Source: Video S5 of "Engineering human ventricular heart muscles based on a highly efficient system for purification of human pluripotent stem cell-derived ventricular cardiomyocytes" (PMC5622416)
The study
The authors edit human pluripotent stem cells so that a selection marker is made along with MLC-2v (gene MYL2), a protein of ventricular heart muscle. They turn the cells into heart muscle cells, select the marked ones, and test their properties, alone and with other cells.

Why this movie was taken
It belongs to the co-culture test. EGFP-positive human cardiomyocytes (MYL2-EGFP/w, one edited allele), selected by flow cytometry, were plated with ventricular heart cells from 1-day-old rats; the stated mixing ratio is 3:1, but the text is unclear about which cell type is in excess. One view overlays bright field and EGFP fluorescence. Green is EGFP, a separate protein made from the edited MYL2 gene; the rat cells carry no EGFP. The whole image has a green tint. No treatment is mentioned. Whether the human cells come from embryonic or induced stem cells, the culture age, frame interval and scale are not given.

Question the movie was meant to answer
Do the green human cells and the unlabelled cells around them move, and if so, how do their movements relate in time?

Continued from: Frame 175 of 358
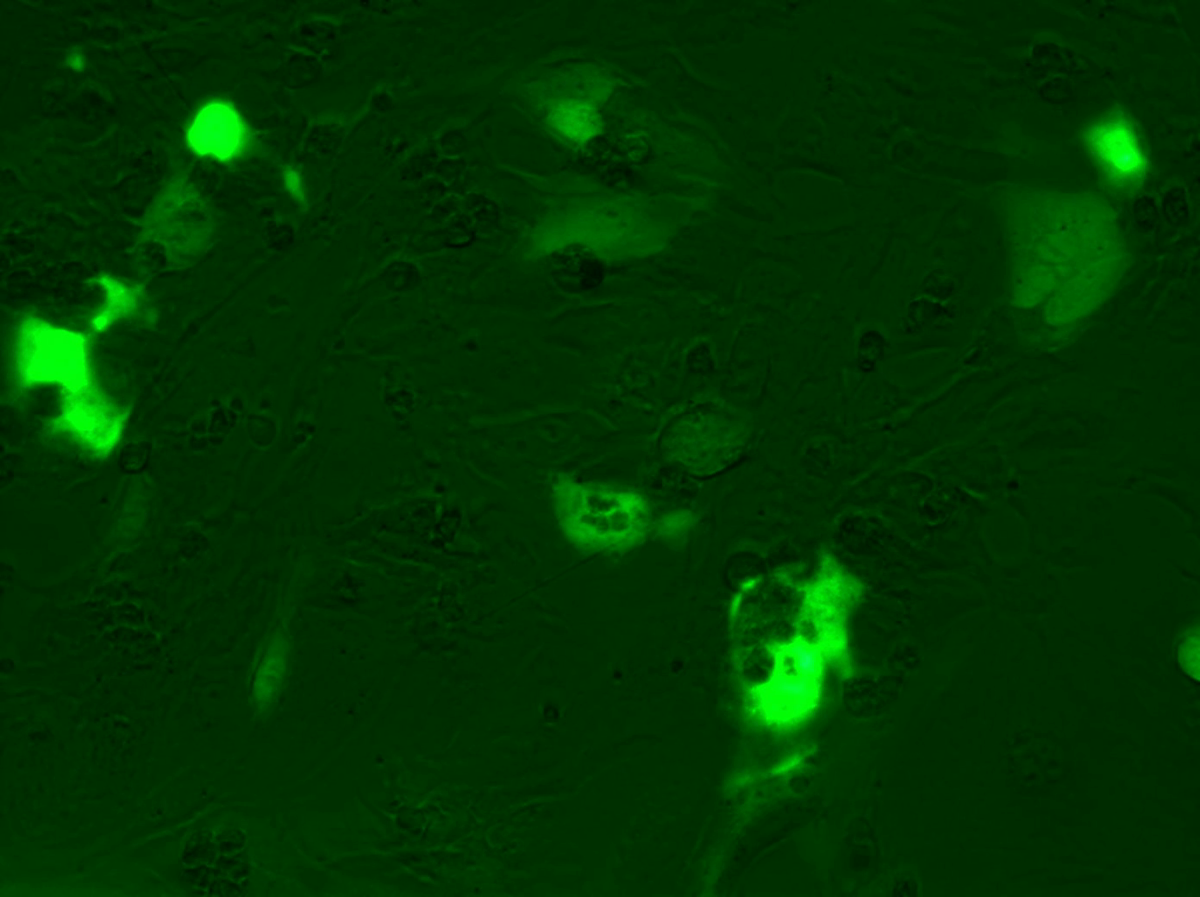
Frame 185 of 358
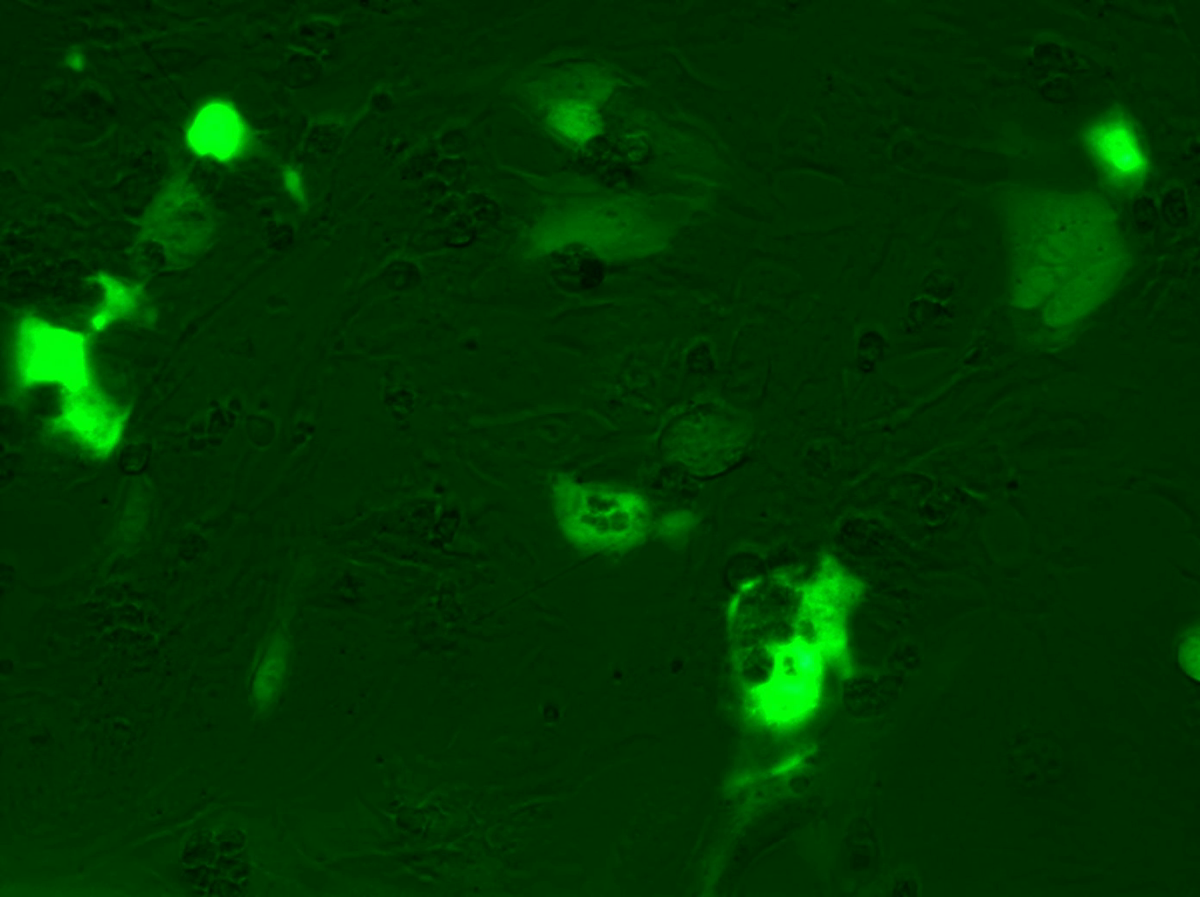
The culture contracts again. Human and unlabelled cells are at rest until frame 184, and at frame 185 both are displaced almost fully in a single step. The unlabelled layer above the bright cluster and the granular layer beside the human chain shorten, losing about two to three per cent of their local area. The faintly fluorescent rounded cell is carried toward the first of these by about one hundredth of its width, the cluster's thin rim swings outward, and the notched border of the large flat human cell moves with the beat.

These outward and sideways shifts of human cells come with convergence in the unlabelled layer, so they belong to contraction, not recoil. The labelled cells that move show little or no net loss of area themselves; some are reshaped or slightly stretched. That makes the unlabelled cells, probably rat cardiomyocytes, the clearest force generators here and leaves open whether the human cells contract against them or are pulled. The onset is once more about 50 frames after the previous one.

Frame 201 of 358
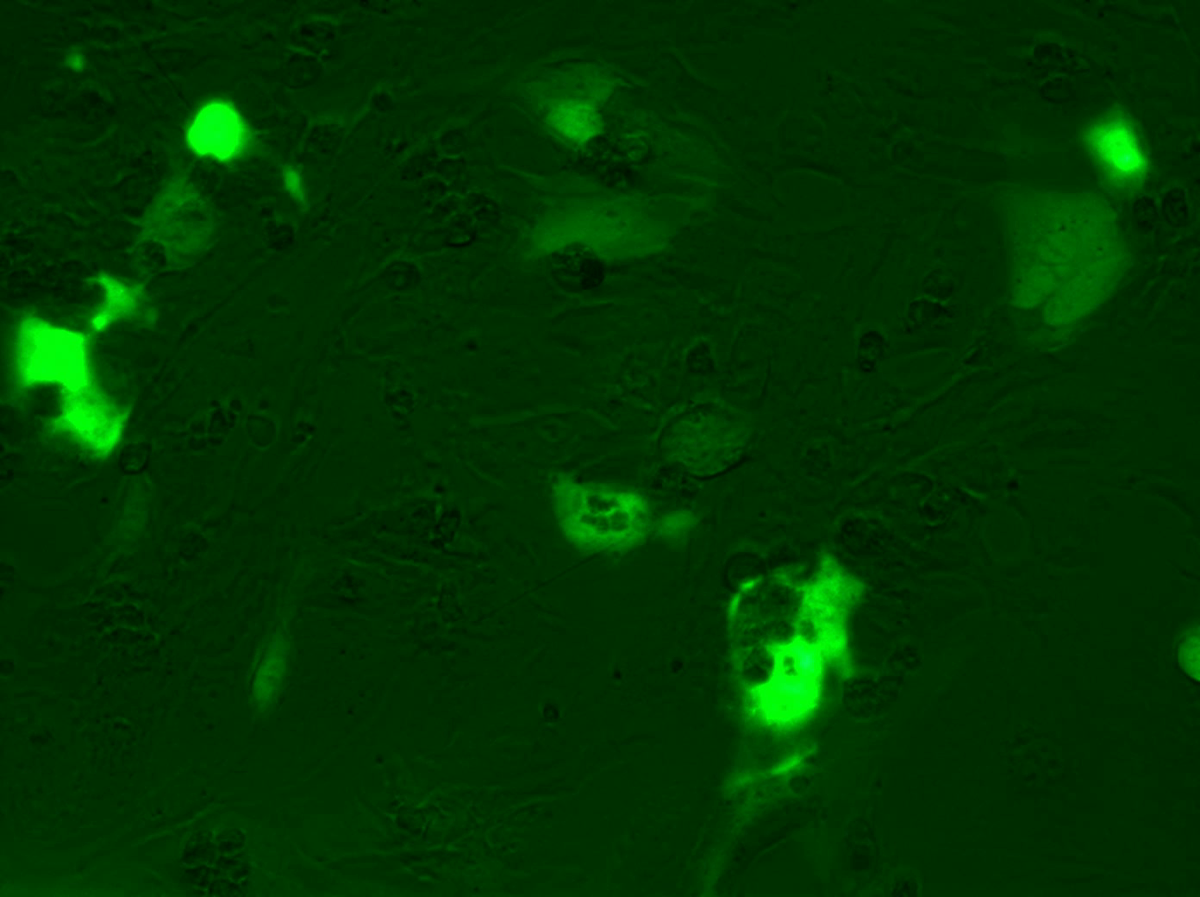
The beat passes its peak and the culture begins to relax, without yet reaching rest. Both populations stay strongly displaced until frame 196. At frame 197 they move back partway together, and at frame 201 about two thirds of the average displacement remains.

Relaxation is uneven. The notched border of the large flat human cell has lost over half of its excursion and the rounded human cell about half, while the unlabelled layer above the bright cluster has lost about a quarter to a third and the layer near the bright compact human cell almost none. An earlier fall of force in some human cells, slower relaxation in some unlabelled ones, or a stiffer attachment pulling particular cells home could each cause this. Some unlabelled patches relax as early as the human cells, so this is a tendency and not a rule of cell type. The two populations clearly share the beat; their different release would be hard to explain if every human cell moved only as a rigid passenger of its neighbour.

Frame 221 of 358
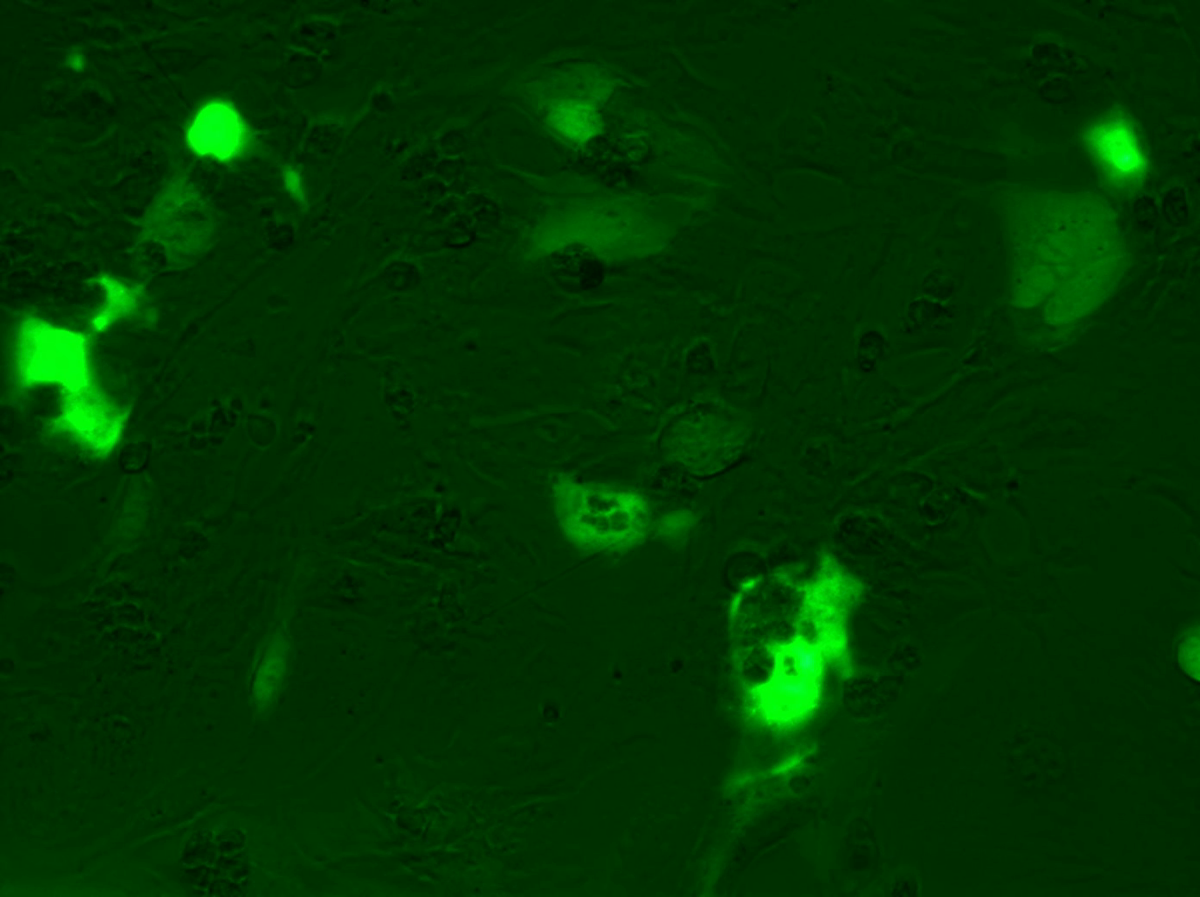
The culture completes its relaxation and enters the pause between beats. The remaining displacement persists until frame 208; at frame 209 the unlabelled layer and the human cardiomyocytes return to resting positions together, and they still hold them at frame 221. The granules above the bright cluster spread to their resting spacing, and the rounded human cell, the cluster's rim and the notched border of the large flat cell sit where they did in earlier pauses.

Return to the same position each time shows elastic, reversible movement and not creeping or migration of cells. In heart muscle generally, low cytosolic calcium now leaves few cross-bridges attached, and adhesions and passive elasticity set length. The human cell with EGFP-excluding areas barely moved even in the beat, so it is either not contracting noticeably or is shielded from its neighbours' pull. A pause shared by both populations matches a common rhythm but, with no motion to time, adds little about how they are linked.

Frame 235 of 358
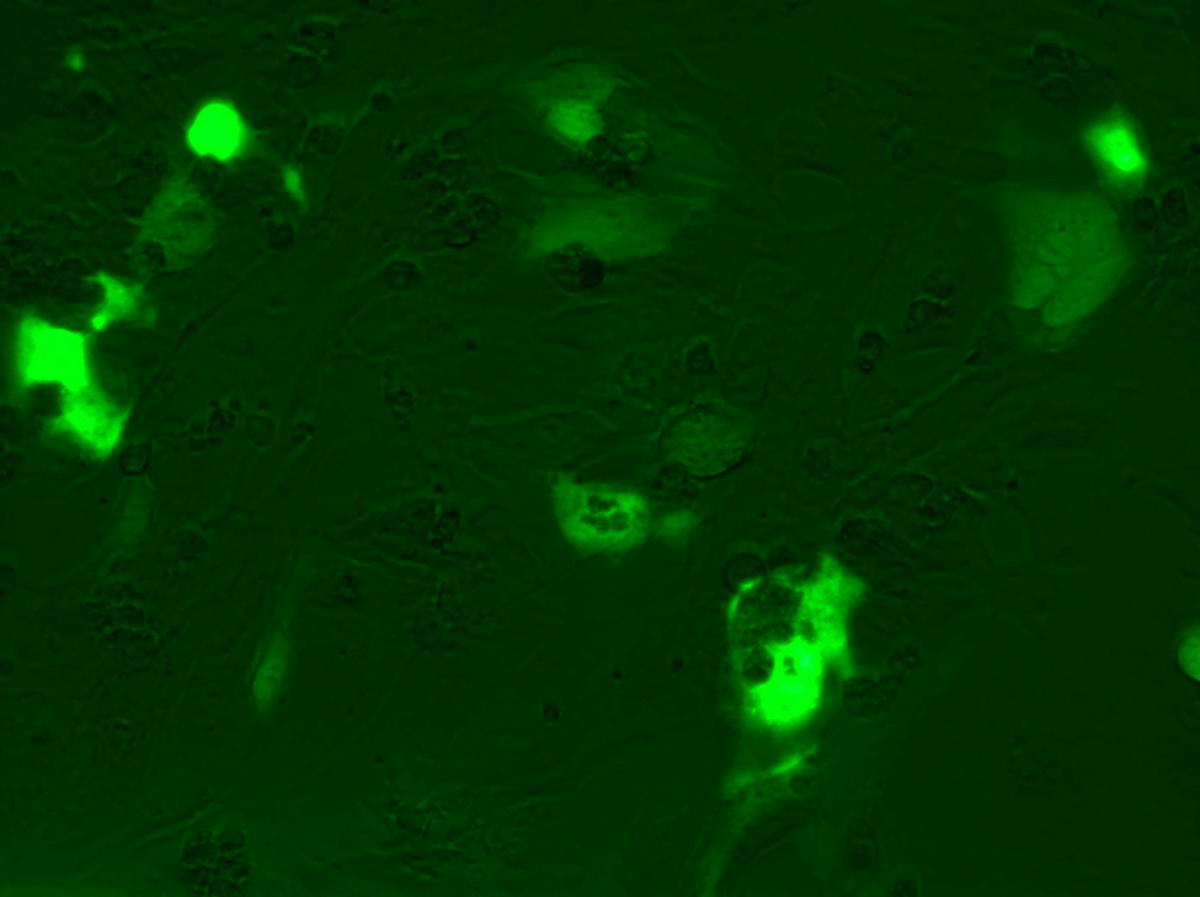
The pause ends and the culture contracts. Human and unlabelled cells hold their resting positions to frame 233, and at frame 234 both are displaced to about full amplitude in one step. In the chain with the block-shaped human cell, the small star-shaped cell shifts toward the granular unlabelled layer behind it, while the granular layer below the chain is drawn the other way. Away from the chain, the layer above the bright cluster converges and the rounded human cell moves toward it.

These opposed directions rule out a shift of the dish or camera and show several contraction centres acting at once. Onset is again about 50 frames after the last and is shared by both populations within the interval at which the picture is renewed. Near-simultaneous shortening at separated foci is what electrical spread through the layer would give. It still does not show that current passes between human and rat cells, because the human cells here adjoin contracting unlabelled neighbours that can move them mechanically.

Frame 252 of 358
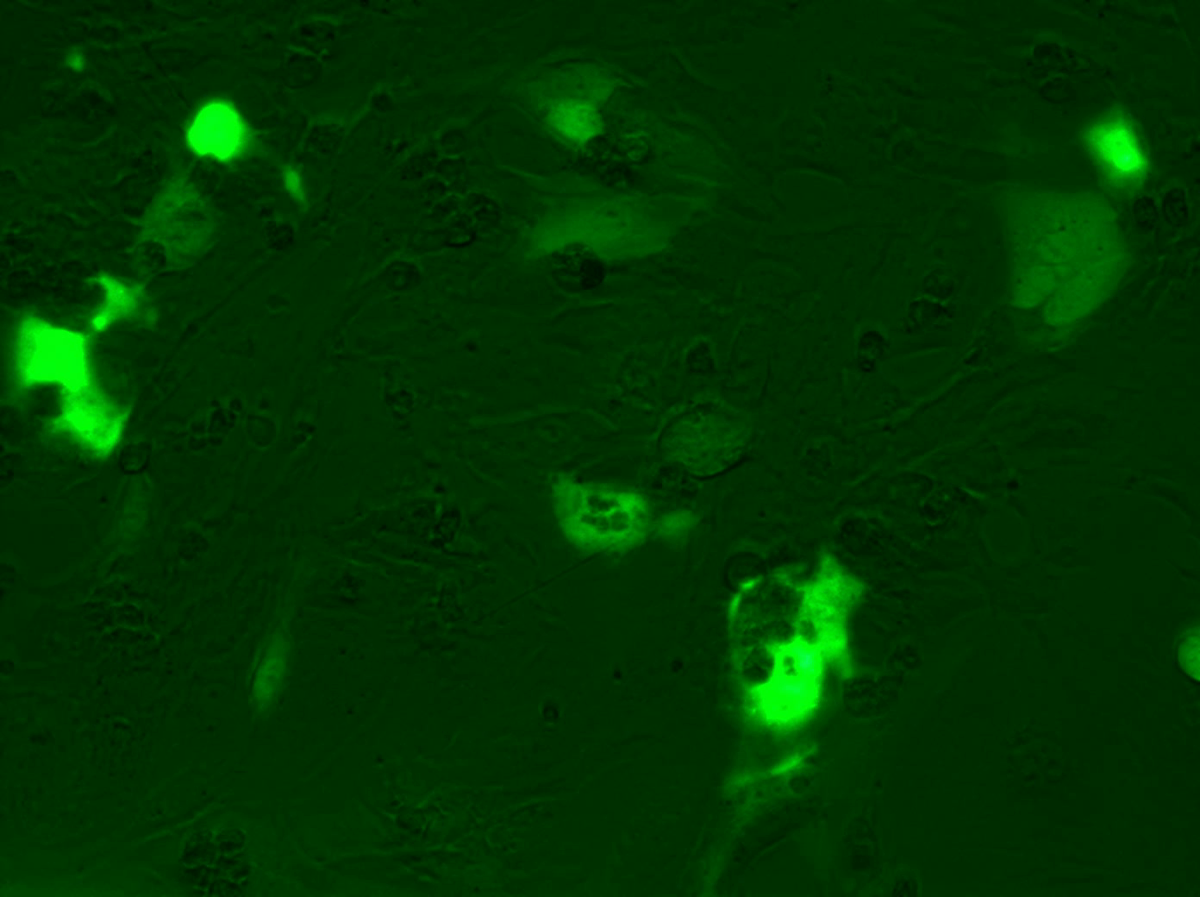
The culture is near peak contraction and then relaxes halfway. The human cardiomyocytes and the unlabelled layer hold their full displacement to frame 246; at frame 247 both fall back to about half of it, where they remain at frame 252. The dark body beneath the flat labelled cell, lifted toward its host at the peak, has dropped about halfway back, so it takes part in the beat.

The release is again uneven. The large flat human cell and the star-shaped cell above the block-shaped one have lost about three quarters of their excursion, whereas the unlabelled granules bordering that star-shaped cell have lost only about a quarter. Force therefore seems to fall at different rates in adjoining cells. Human cells with quicker calcium removal, unlabelled cells with a longer contraction, or passive recoil of stretched human cells could all explain this. Neonatal rat ventricular cells often beat spontaneously in other cultures, so the unlabelled layer could be pacing the whole, but nothing here shows where the beat starts.

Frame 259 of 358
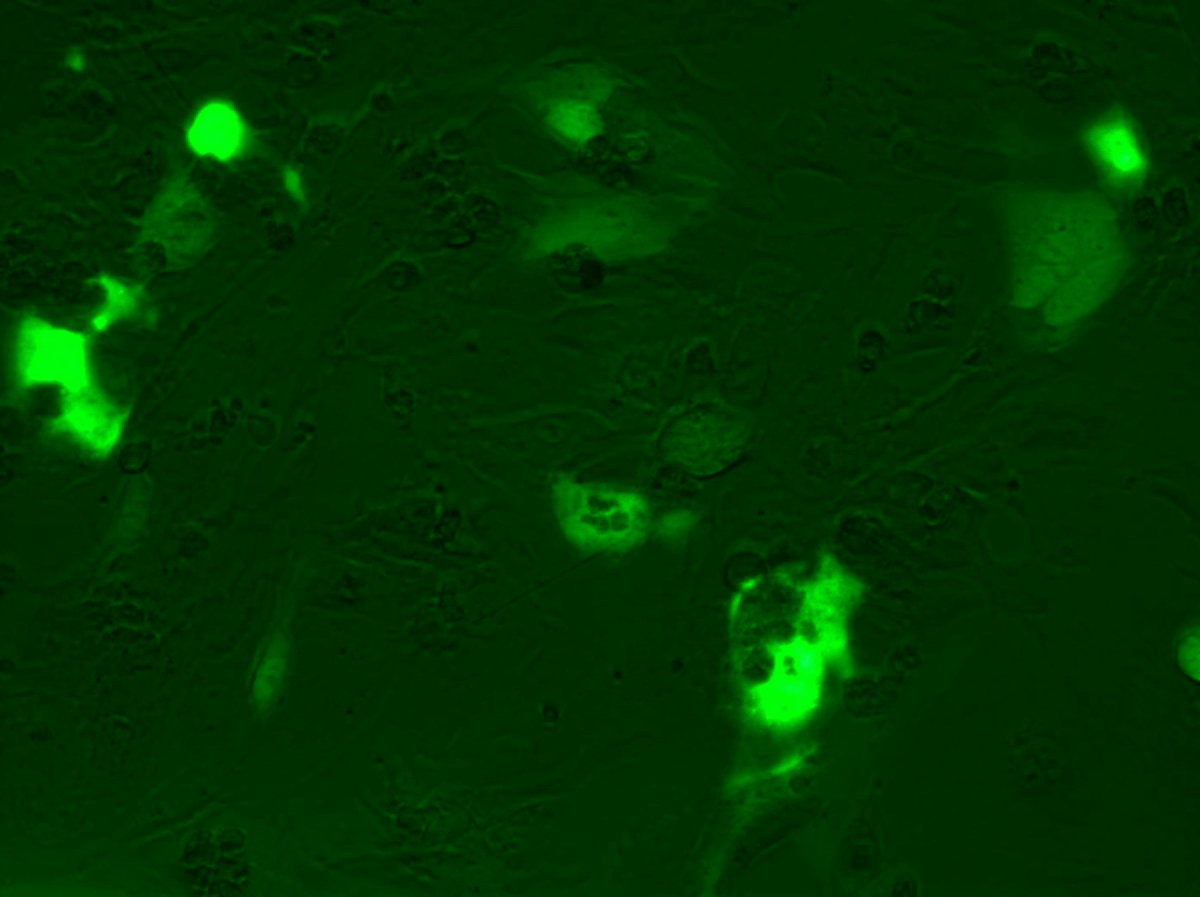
The culture finishes its relaxation. Both populations are still partly contracted at the start of this interval, and at frame 259 the human cardiomyocytes and the unlabelled layer return to rest together. The unlabelled layer makes the larger final move, because it had kept more of its displacement: the patch above the bright cluster spreads out, and the rounded human cell and the cluster's thin rim settle back by smaller amounts.

With few active cross-bridges, the cells are probably held by adhesions and passive elasticity again. The stillness of the frames just before the final recoil does not indicate rest, since the same recorded picture is held for about 12 frames while the cells are mid-relaxation. Both populations end the beat within the same step. This confirms a shared cycle, but not whether a human cell's relaxation is its own or follows release by its neighbours.

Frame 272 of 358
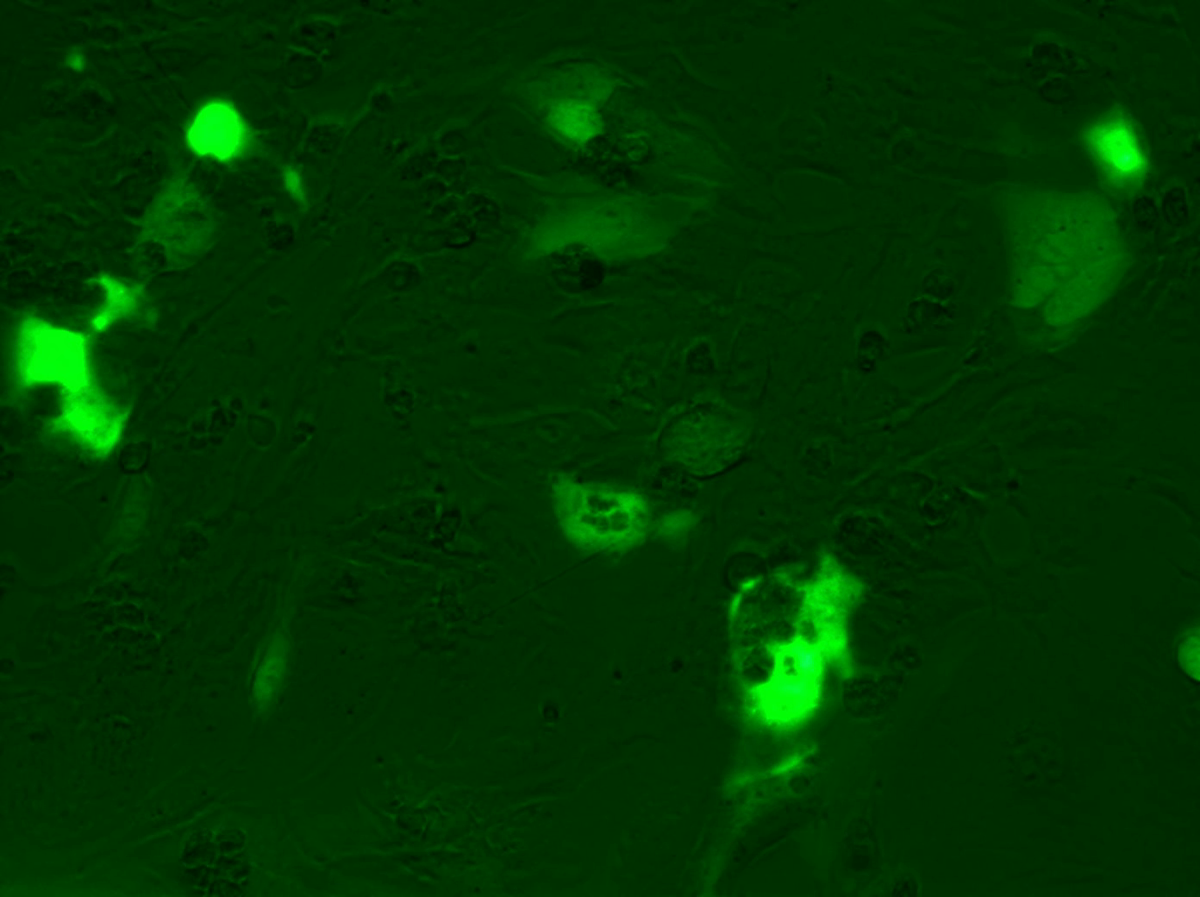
The culture rests for almost all of this interval, then shows what is probably the first trace of the next contraction. Human and unlabelled cells hold their positions to frame 271. At frame 272 both shift slightly, by about a tenth to a fifth of a full beat, in the directions they take when contracting: the rounded human cell toward the layer above the bright cluster, that layer inward, and the notched border of the large flat human cell along its usual path.

A beat caught just after its start would look like this, as calcium begins to engage cross-bridges. The shift is small, but its consistent direction at separate sites makes random flicker unlikely. Human cells and unlabelled cells are both involved at this early stage, so neither population visibly waits for the other to finish shortening. That narrows the possible delay between them, although electrical spread and immediate mechanical pulling would both be quick enough to fit.

